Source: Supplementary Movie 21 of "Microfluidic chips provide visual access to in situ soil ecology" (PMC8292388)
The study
The authors bury transparent microfluidic chips (PDMS silicone on glass, inner height about 7 µm) in soil, or incubate them with soil in the laboratory, and use a microscope to watch the soil microbes and minerals that enter and how they interact with each other and with the pore space.

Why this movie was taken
It is one of the general observations of bacteria and fungi sharing a pore. The chip was first filled with liquid malt extract medium and buried in a grove in Lund, Sweden, for about two months (experiment 1). The organisms are an unidentified natural community. The right panel is unstained bright-field video in greyscale, so brightness is not a molecular marker. The left panel is a drawn key to the scene: chip grey (c), water light blue (w), hypha orange (h), bacteria dark red (b). Scale bar 20 µm. The methods describe real-time videos, but no clock is printed and the frame interval of this movie is not stated.

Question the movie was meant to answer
How are bacteria distributed and how do they behave in a channel that contains a fungal hypha, and what is the state of the hypha?

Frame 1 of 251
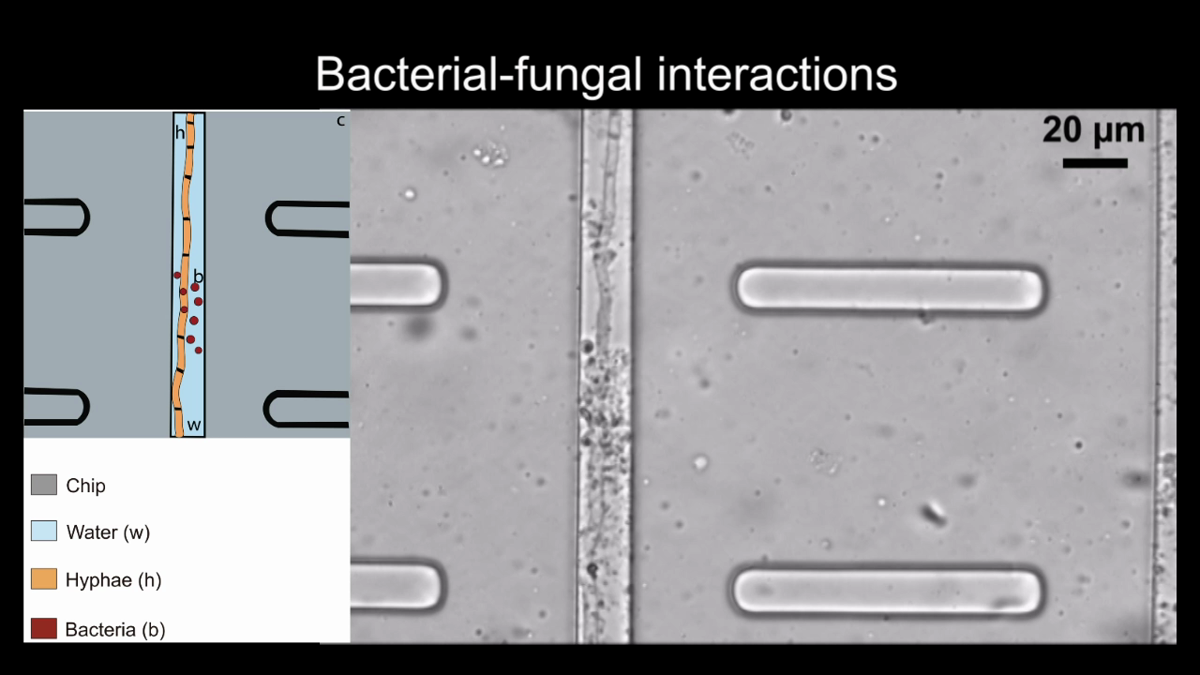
A broken fungal filament and a natural soil bacterial community share one water-filled channel about 16 µm wide and 7 µm deep, so any cell moving along it stays close to the hypha. A hypha is a walled tube divided by cross-walls (septa). In this one, an upper stretch about 3.5 µm wide, pale inside and crossed by dark bars that are probably septa, ends at a gap of 2–3 µm. A second piece begins beyond the gap, slightly offset, with a blunt, dark-cornered end and a greyer interior. The authors' title for this movie likewise calls the hypha fragmented; the bars on the drawn key could stand for septa, breaks or both. In other work, a breach lets cytoplasm bleed out unless septal pores are plugged (PMC2694278), so compartments beside the gap have probably lost their contents or been sealed off.

Bacteria-like cells and granules are unevenly distributed. A few larger bodies lie at the broken end, the water beside the upper hypha is nearly clear, and farther down a crowd with a sharp upper edge hides much of the second piece. Some grains may be mineral or debris. The crowd could mark nutrients released by the broken hypha, attached growth, or trapping. One unstained frame cannot tell what fills the greyer piece.

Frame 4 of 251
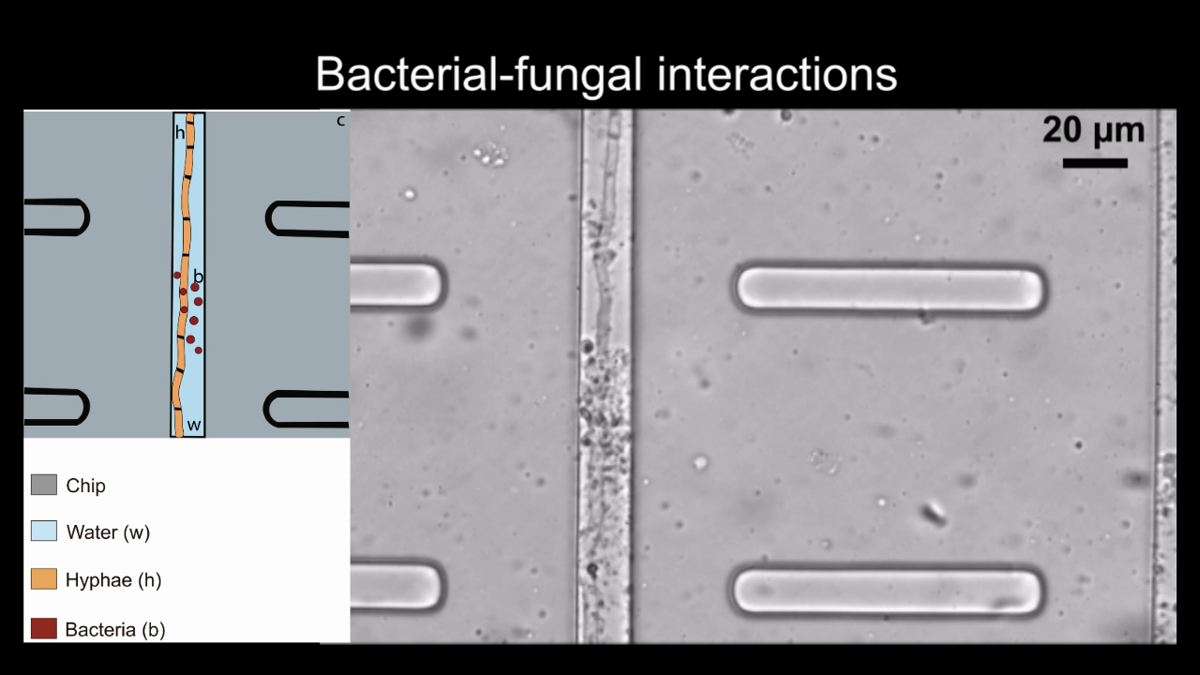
The broken hypha already shows movement inside it while the crowd around it stays put. In the pale compartment next to the gap, faint small bodies shift about 3 µm toward the broken end, staying between the hyphal walls, and the contents of the greyer piece rearrange. If playback is real time, three frames last about a tenth of a second, far too short for a 1 µm particle to diffuse that distance. Swimming bacteria that have entered an emptied tube would fit. Cytoplasmic streaming is an alternative, as it can reach tens of micrometres per second in some fungi (PMC2694278), although a tube broken open beside the moving bodies makes intact streaming less likely.

The crowd's sharp upper edge, the large round body against the channel wall and the dark clumps across the middle do not move, so these larger bodies are probably attached or wedged. The finest grains in the crowd differ slightly, as small loose cells jostling in water would.

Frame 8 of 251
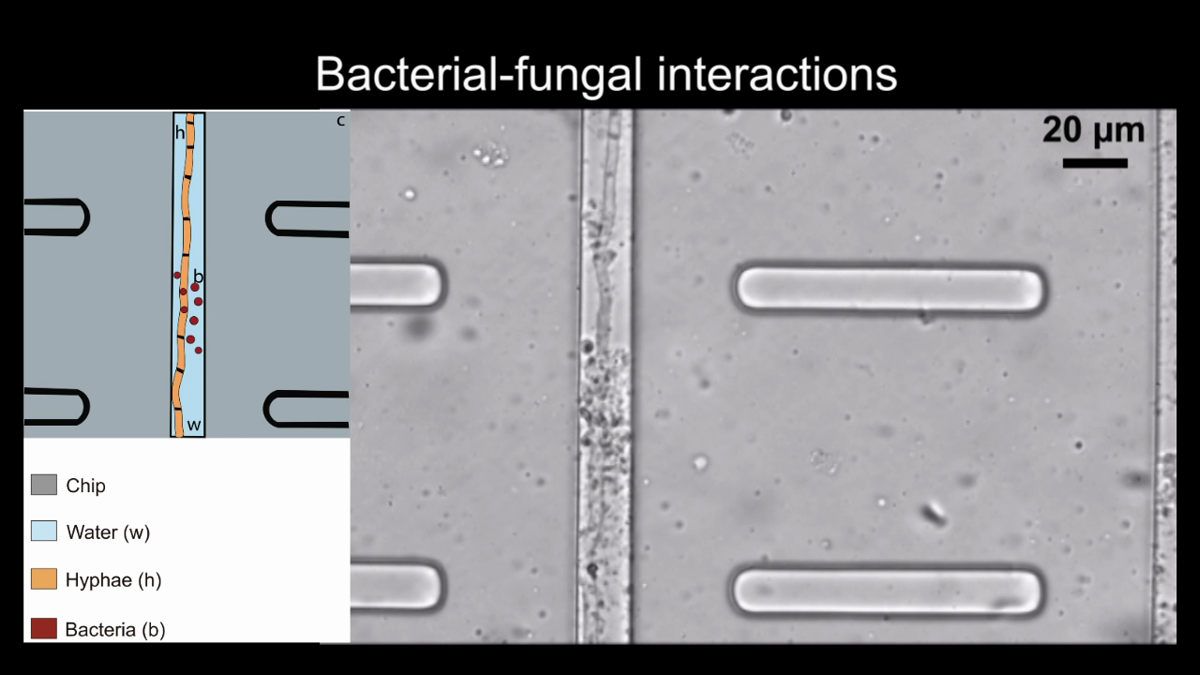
Small bodies inside the hypha keep moving while the larger pieces of the crowd stay fixed. In the pale compartment they reach the broken end, roughly 2 µm farther on, and the contents of the greyer piece jostle and change places without leaving the outline of the tube. The rearrangement is several times stronger than the flicker over plain chip, so it is real motion. It reaches from wall to wall of the hypha and falls off sharply outside, which fits bodies inside the tube rather than cells swimming above it.

The crowd keeps its upper edge and the round body stays against the channel wall. The pattern suggests two populations: attached or jammed bodies in the channel, and loose, probably bacterial ones inside the dead or emptied tube. Unstained images cannot prove that the moving bodies are bacteria rather than organelle remnants stirred by Brownian motion, particularly in the greyer piece, where no long path can be followed yet.

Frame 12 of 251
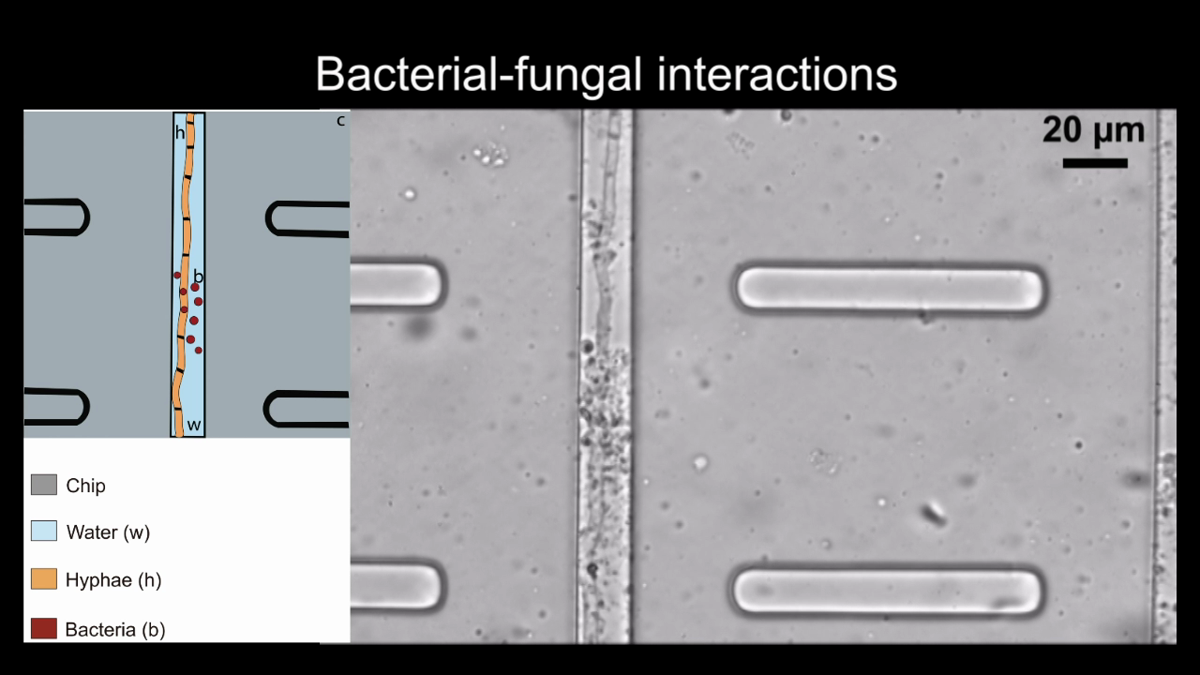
The contents of the greyer hyphal piece continue to jostle, while the pale compartment stays comparatively quiet over these four frames, with faint bodies lingering near the broken end. The crowd keeps its upper edge and its larger bodies stay in place.

The loose grains show no shared drift along the channel, so there is no sign of water flow strong enough to carry cells over this interval, and the jostling inside the hypha is not simply water being pushed through it. If the water is nearly still, anything released at the break would spread mainly by diffusion, and bacteria could stay close to such a source without being washed away. That is a possibility, not something seen here.

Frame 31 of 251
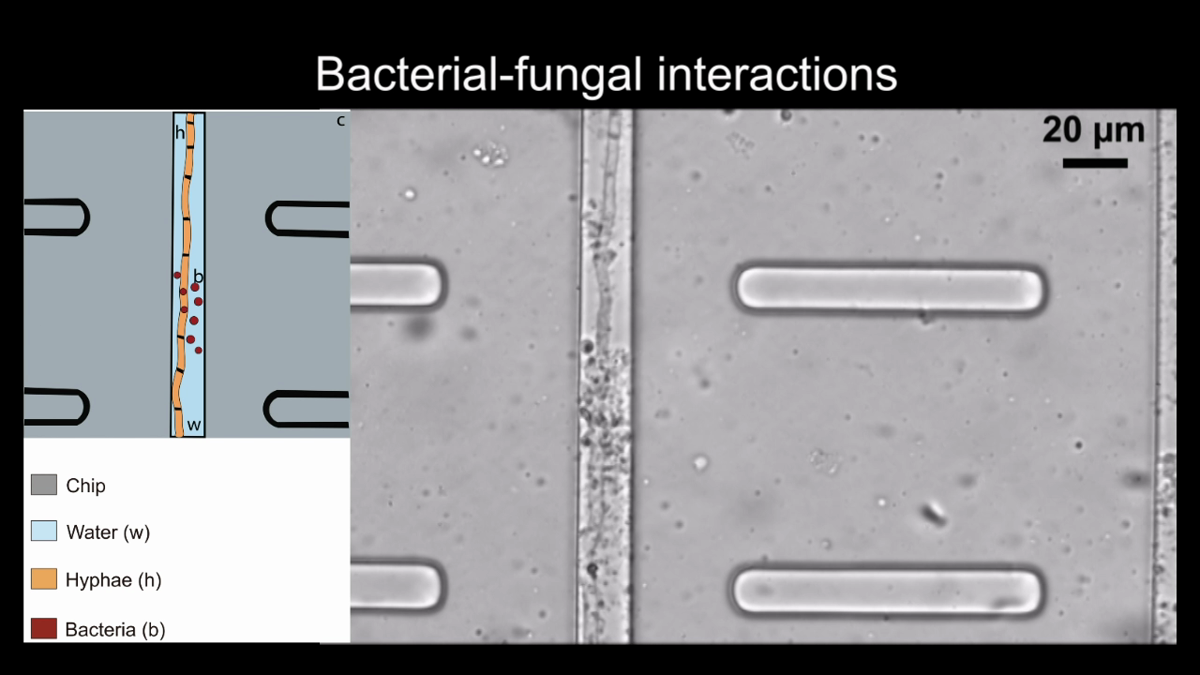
A small body now appears to run back up inside the pale hypha, from near the broken end toward the septum, covering roughly 10 µm. Motion toward the gap and now away from it, in the same compartment, argues against a steady stream of cytoplasm or a one-way flow and favours a swimming bacterium that has entered the open tube. At real-time playback its pace would be a few tens of micrometres per second, comparable with soil bacteria such as Pseudomonas putida, which averaged about 32 µm/s in liquid (PMC9765564).

A few faint cells also move in the open water beside the upper hypha, so that stretch is thinly populated rather than empty. The contents of the greyer piece keep rearranging. By contrast, the crowd's sharp edge, the round body and the dark clumps hold their positions, as expected if they are held by adhesion or a sticky matrix, or wedged around the hypha, though no matrix is visible.

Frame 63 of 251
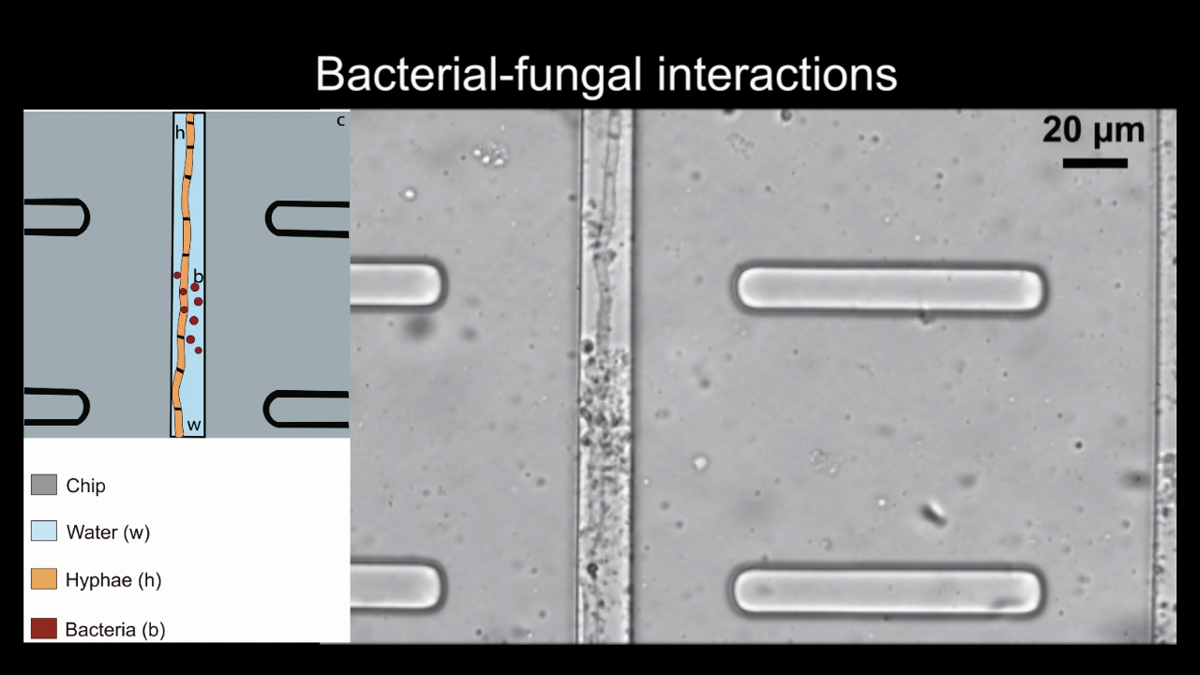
Bacteria-like bodies swim both inside the pale hypha and in the water beside it. One runs about 11 µm from the septum to the broken end, the whole length of the compartment. Another darker one moves up against the septum and stays there, as a cell would at a dead end. Outside the tube, a faint body travels along the clear water toward the level of the break at roughly 10–15 µm/s, if playback is real time. In a second, a free particle about 1 µm across would wander only about a micrometre by Brownian motion, so these paths are directed.

The greyer piece stays agitated within its walls. The larger bodies in the crowd keep their positions relative to one another and are probably stuck or packed tightly, but this does not hold for every grain: one small grain beside the lower clump creeps about a micrometre. Movement in both directions through a broken tube makes an emptied, bacteria-colonised hypha more likely than one with living, streaming cytoplasm.

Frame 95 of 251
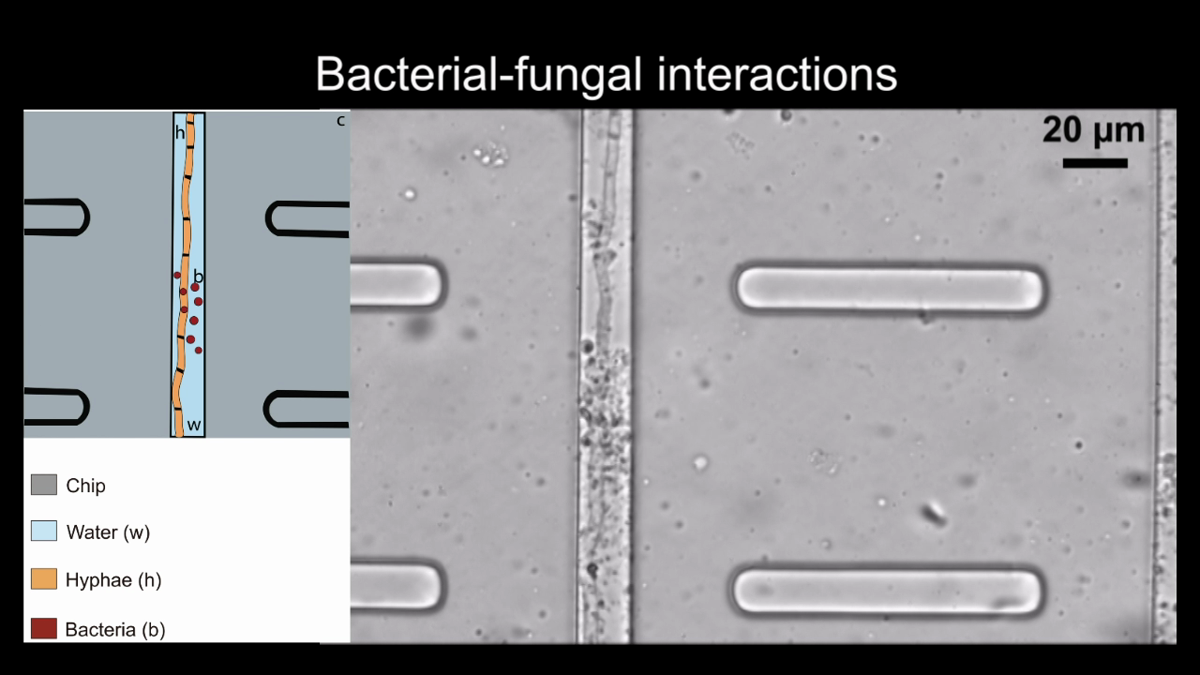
Another small body runs inside the pale hypha from the septum to the broken end, about 11 µm in two thirds of a second if playback is real time, while the one beside the septum stays parked. Beyond that septum, in the next compartment, a third body leaves its resting place and moves toward the septum near the end of the interval. Bodies that rest, start and run independently look like separate swimming cells, not like cytoplasm flowing together.

The contents of the greyer piece keep jostling. The round body, the dark band and the compact clump farther down keep their places, which adds to the case that these larger pieces are attached or jammed. The crowd's upper edge does not advance. A second or so is far too short for bacterial growth, since even fast-growing bacteria need tens of minutes to divide, so the crowding records earlier growth, arrival or trapping.

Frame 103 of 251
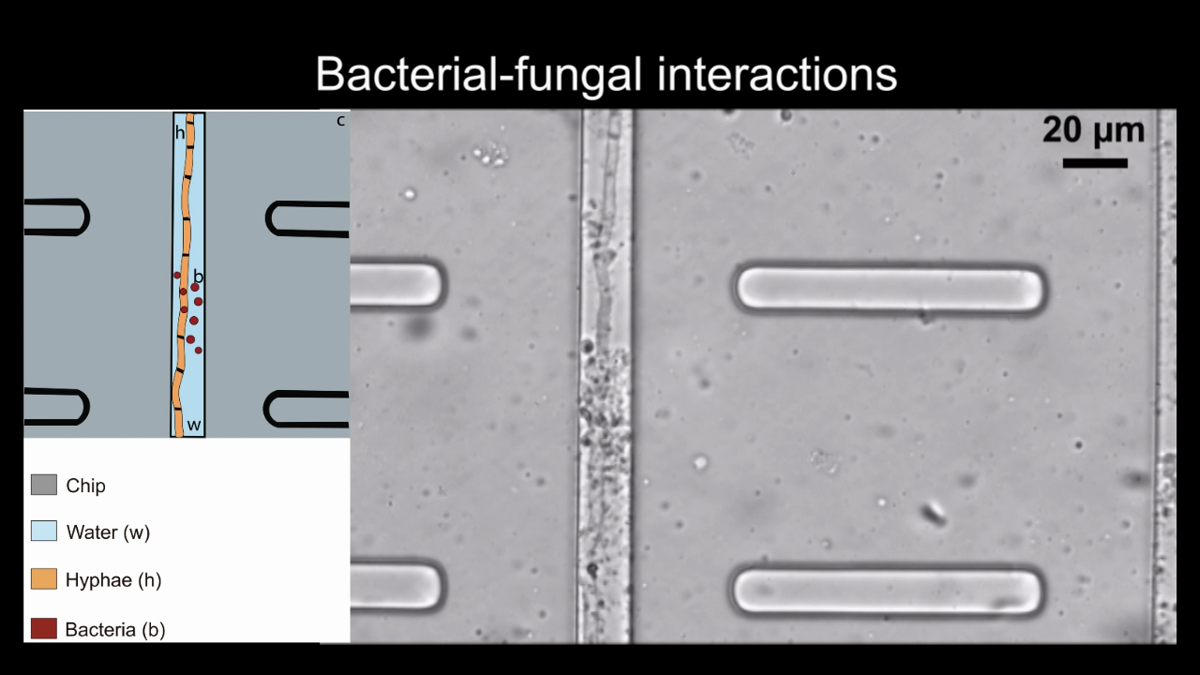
A small body again runs along the inside of the pale hypha toward the broken end, covering about 5 µm in this fraction of a second, and the contents of the greyer piece keep rearranging. The band, the round body and the lower clump stay where they are.

The larger dark bodies beside the broken end, above the main crowd, are also still. They have open water around them, so crowding cannot explain their stillness. They are probably stuck to the hyphal wall or to the chip surface, and some may be debris rather than cells. In other work, soil bacteria often settle on hyphal walls, where exudates or dead wall material can feed them, and a break would be a plausible place for such food to escape, but nothing here shows that these bodies are feeding.

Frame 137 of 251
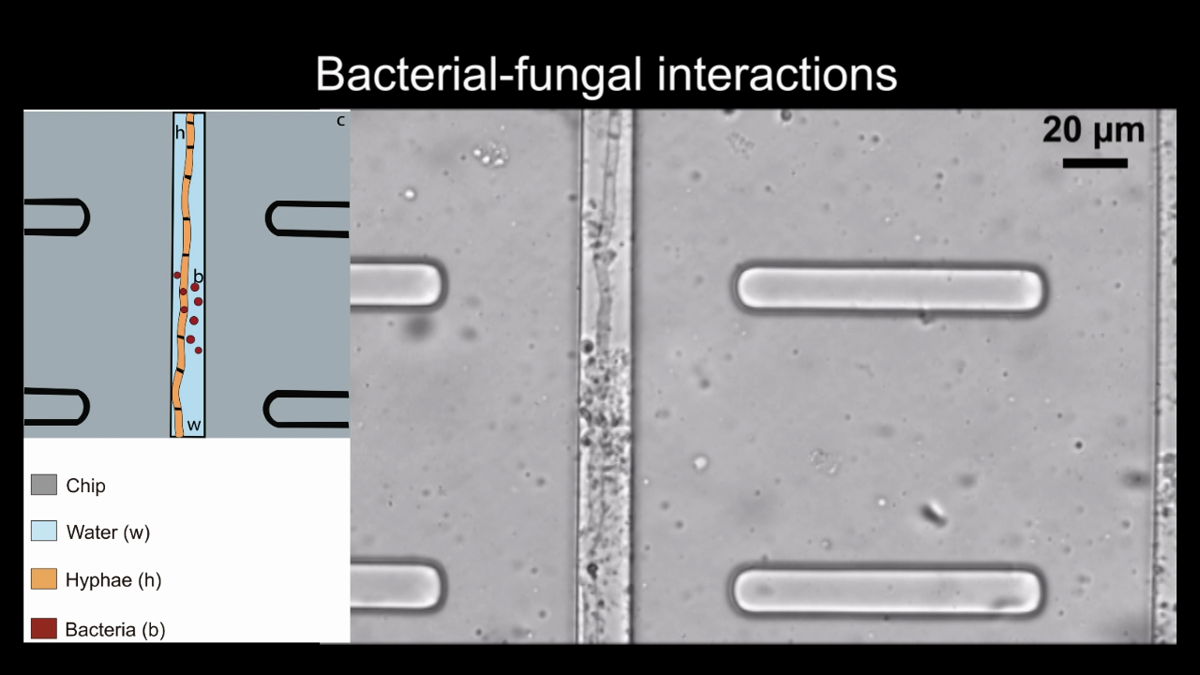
The bacterial community includes cells that swim freely. In the clear water, an elongated body, shaped like a rod bacterium, moves diagonally about 8 µm up to the hypha and lingers beside it. Inside the pale hypha a body reaches the broken end and stays there. The round body, the band and the lower clump do not move, so swimming and attached or jammed cells share this channel.

The hypha is not equally filled along its length. The upper stretch is pale and holds a few separate moving bodies, while the piece below the break looks greyer and its contents jostle everywhere except in a narrow still zone across the tube. That zone probably marks a septum dividing the piece into two compartments. The grey shade therefore probably reflects densely packed mobile contents. Bacteria filling a dead compartment would fit, but cytoplasmic granules in Brownian motion would look similar, and a difference in height within the channel could add to the shade.

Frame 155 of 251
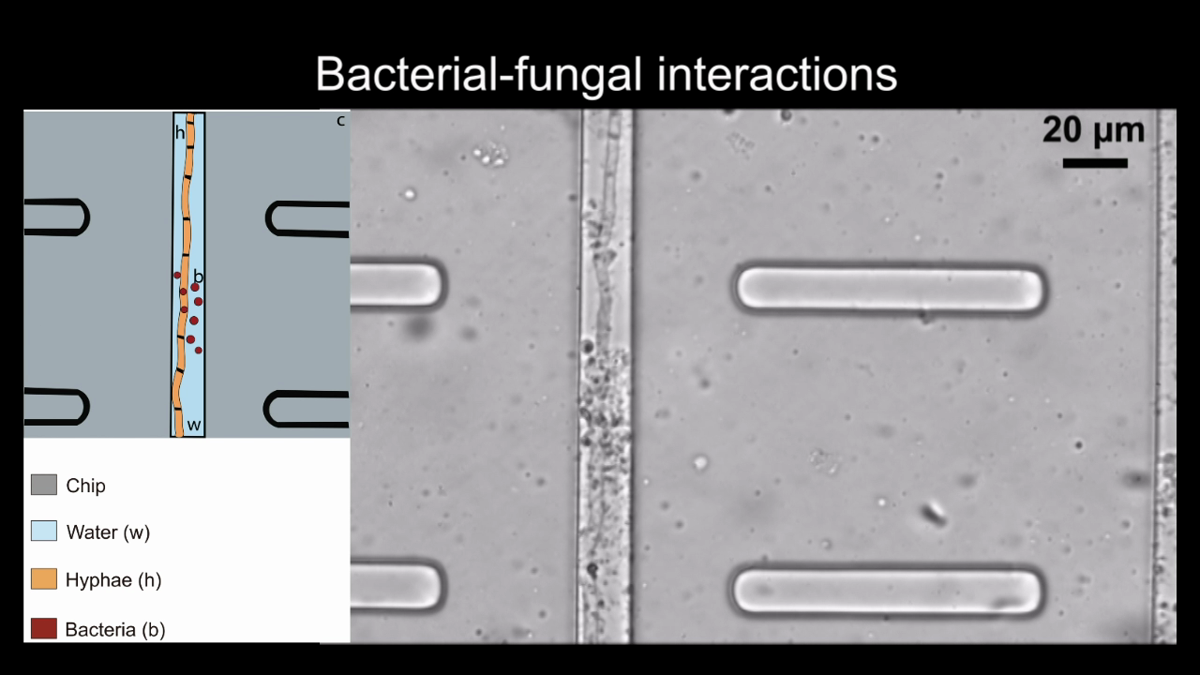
A body leaves the septum and runs about 11 µm down the inside of the pale hypha to the broken end, at roughly 30–40 µm/s if playback is real time. The neighbouring body parked at the break does not move with it, so this is not bulk flow through the tube. The greyer piece keeps its shade and its contents keep jostling.

Outside the hypha, bacterial crowding is uneven. It is heaviest from the upper edge to the band and looser below it, where small bodies have more room, and this looser region also shows more movement than the dense part. The round body, the band and the lower clump keep their places. The band may partly block the passage and hold back material around the hypha, but without visible flow that is a guess.

